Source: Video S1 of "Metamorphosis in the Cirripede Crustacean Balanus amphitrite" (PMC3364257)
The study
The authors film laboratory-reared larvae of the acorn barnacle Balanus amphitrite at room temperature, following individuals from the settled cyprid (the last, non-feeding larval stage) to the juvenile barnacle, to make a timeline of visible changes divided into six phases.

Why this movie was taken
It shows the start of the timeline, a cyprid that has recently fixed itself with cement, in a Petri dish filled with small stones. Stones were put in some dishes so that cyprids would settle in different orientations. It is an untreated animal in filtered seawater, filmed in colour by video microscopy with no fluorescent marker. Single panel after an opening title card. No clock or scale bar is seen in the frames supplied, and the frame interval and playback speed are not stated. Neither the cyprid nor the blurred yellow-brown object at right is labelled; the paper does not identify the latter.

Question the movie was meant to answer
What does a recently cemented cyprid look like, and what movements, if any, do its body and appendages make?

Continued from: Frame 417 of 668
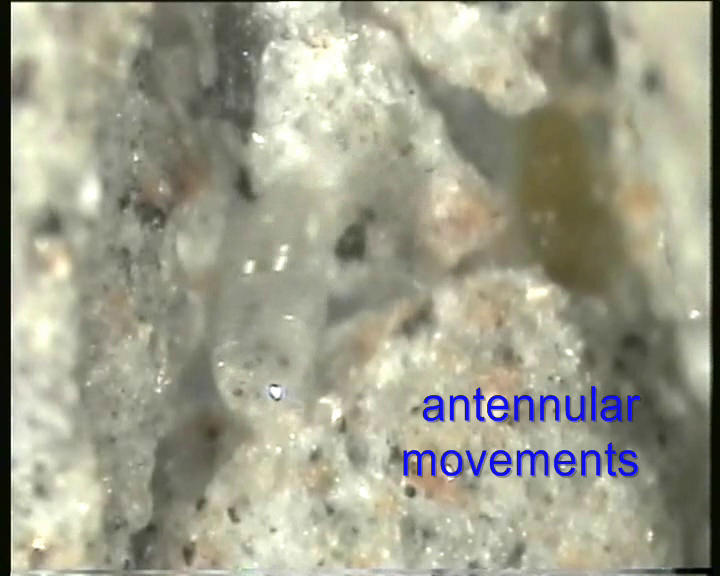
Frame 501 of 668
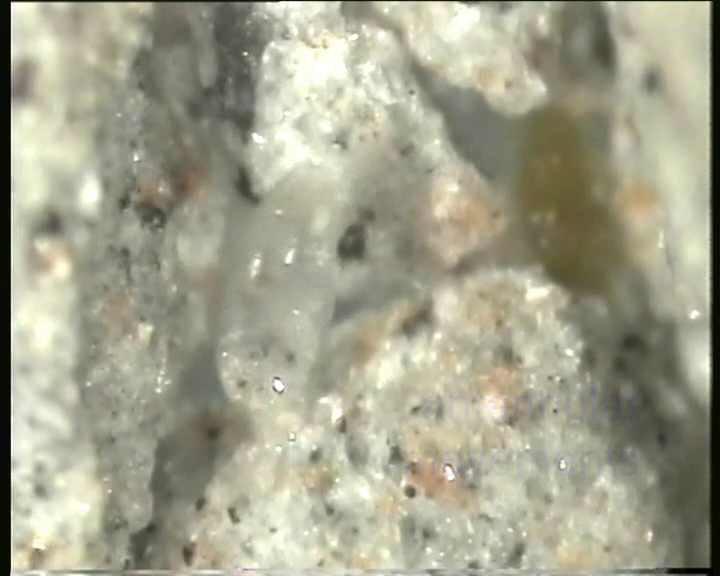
The cyprid sets and holds a range of tilts instead of springing straight back, which suggests muscles actively setting the angle of a tethered body. It stays swung away from the pinkish stone until about frame 463, creeping partway back by about 430 and out again by 443. It then tilts quickly toward that stone, covering most of the dark patch by 475, eases partly outward by 485 and leans in again at 487. Between about 493 and 497 it swings out once more, and it is still out at 501. The slight reversal at 416 therefore did not lead to a full recoil.

The blunt end again moves least, supporting a pivot near it. Opposing antennular muscles could hold and then reverse the tilt about cemented discs, as the caption implies, but the antennules remain unresolved and trunk muscles could contribute. The brightest spot at the blunt end vanishes in the inward poses and returns in the outward ones, so it is probably a tilt-dependent glint. The small dark spots persist through all of them, so they more likely belong to the carapace or tissue beneath it.

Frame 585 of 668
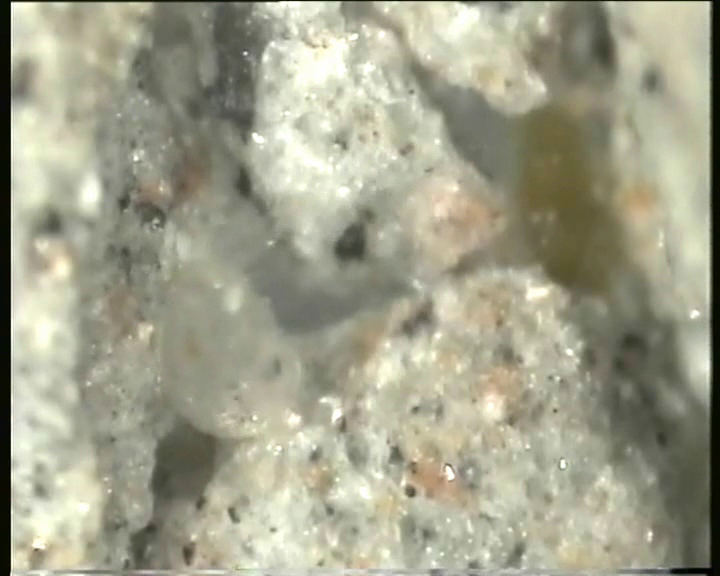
The cyprid makes its largest swing so far, so it still has strong muscles and slack in whatever holds it. It leans toward the pinkish stone by frame 529 and smears in motion at 543. By 557 it has swung down and away, uncovering the gap and the whole dark patch on the stone behind. Its outline is now short and rounded, probably because the long carapace is tipped toward or away from the viewer, not because the body contracted. It moves partway back by 571 and stays close to that pose at 585.

The blunt end moves too, which weakens my proposed pivot there; the anchor may be hidden beneath the body. Such freedom also argues against tight wedging, and staying at the site fits cemented antennules flexing and extending, though neither they nor the cement are resolved. A small reddish-brown spot travels with the body, so it is probably pigment, but it cannot be identified as an eye.

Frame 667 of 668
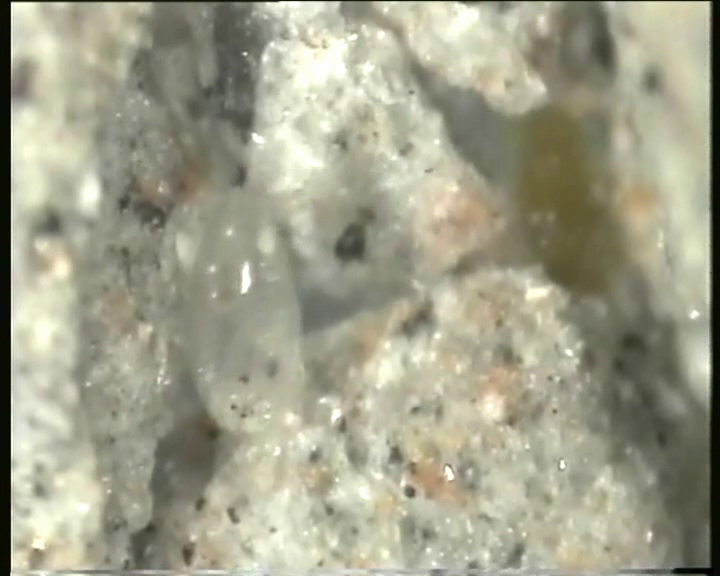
The cyprid reverses its largest swing and rights itself, so that excursion was neither a collapse nor a break from its anchor. It first dips twice more, at about frames 593 to 597 and again at 601, with a partial rise at 599 between them, so it is still pumping up and down while tipped. It then rises through 612 and 626 and by 640 stands close to its earlier pose, where its upper end keeps making small, quick side-to-side sways to the end. As it rises, the reddish-brown spot moves well away from the small dark spots near the blunt end, which shift much less. This supports the view that the rounded outline was a long carapace seen partly end-on.

During the dips, thin, pale, roughly parallel strands cross the water between the upper part of the body and the pale stone, much like those in the first swing. They could be antennules stretched to an anchor on that stone, or setae of the thoracic limbs. The blunt end's limited travel points instead to a pivot near that end, so the anchor's position remains open. Antennular flexors and extensors working against cemented discs could produce this tilt and recovery, as the caption implies, but no joint, disc or cement is resolved. To the end the animal keeps its larval form: fixed in place, apparently, but still muscular, with no remodelling visible.

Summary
The barnacle cyprid commits to a site by cementing its antennular discs. From other work, cement fixes only the antennule tips, so muscles behind them could still move the body. The title card (frames 7–91) calls this animal recently cemented. In the first stony view (about 101–301), a streaked, brownish body lies still, jerks from about 119 to 157 and briefly at 177–179, then jerks in short, irregular bursts through 285 without leaving its crevice; the caption names thoracopod beating. A fade ends this shot, so it shows no end to the activity.

The second shot (303–667) may show another individual. This translucent cyprid swings out from 321, farthest at about 335, and returns by 359, rests, then swings abruptly at 412. It holds a range of tilts (417–501), tips steeply by 557, dips twice more at 593–601 and rights itself by about 640, still swaying slightly. Opposing antennular muscles working against cemented discs probably drive these movements, as the caption suggests. The animal stays at its site and keeps its larval form, with no visible remodelling. Real durations are unknown.

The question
The movie answers partly. A recently cemented cyprid still looks like a larva: a smooth, elongated, translucent body, brownish and streaked in the first shot (187) and clearer in the second (387, 667). It is plainly mobile. Whole-body movement against still stones is clear at 119–157, 177–179, in bursts at 199–285, and at 321–359, 412–543 and 543–667. The same study's second movie supports this: a cemented cyprid there is captioned as moving its whole body like an exploring one, and a card 30 minutes later says body movements have almost ceased. Which appendages cause the movement is not clear. Thoracopod beating rests on the caption plus jerks of the whole body; no separate motion inside the carapace is made out. Antennular movement rests on the caption plus swings that stay at one site, and pale strands at 327–339 and 593–603 that might be antennules or limb setae. No limb, antennule or cement is resolved with certainty, and crevice support is not excluded.

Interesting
First, the second cyprid holds different tilts between quick reversals (412–501). This could mean active postural control and not simple elastic recoil. I am fairly confident of the poses, since the stones show no sign of a cut at 412, but not of their cause. Continuous, timed side views with antennules visible, or recordings of muscle activity, would test it.

Second, the anchor's position is ambiguous. The blunt end usually moves least (412–501, 605–640), which suggests an anchor there and would make it the head end. Yet strands join the upper part of the body to the stones when it swings away (327–339, 593–603). If they are antennules, the upper end is the head; if they are setae of the thoracic limbs, it is the rear, which would fit a head at the blunt end. My confidence in either is low. Filming through glass after settlement, with cement stained, would locate the anchor.

Third, small dark spots near the blunt end persist through most tilts (387–667), while a reddish-brown spot lies farther along the body. They probably belong to carapace or tissue, perhaps pigment cells; a link to oil cells or eyes is a guess. Lipid staining and high-resolution imaging through metamorphosis could identify them and show whether they persist.

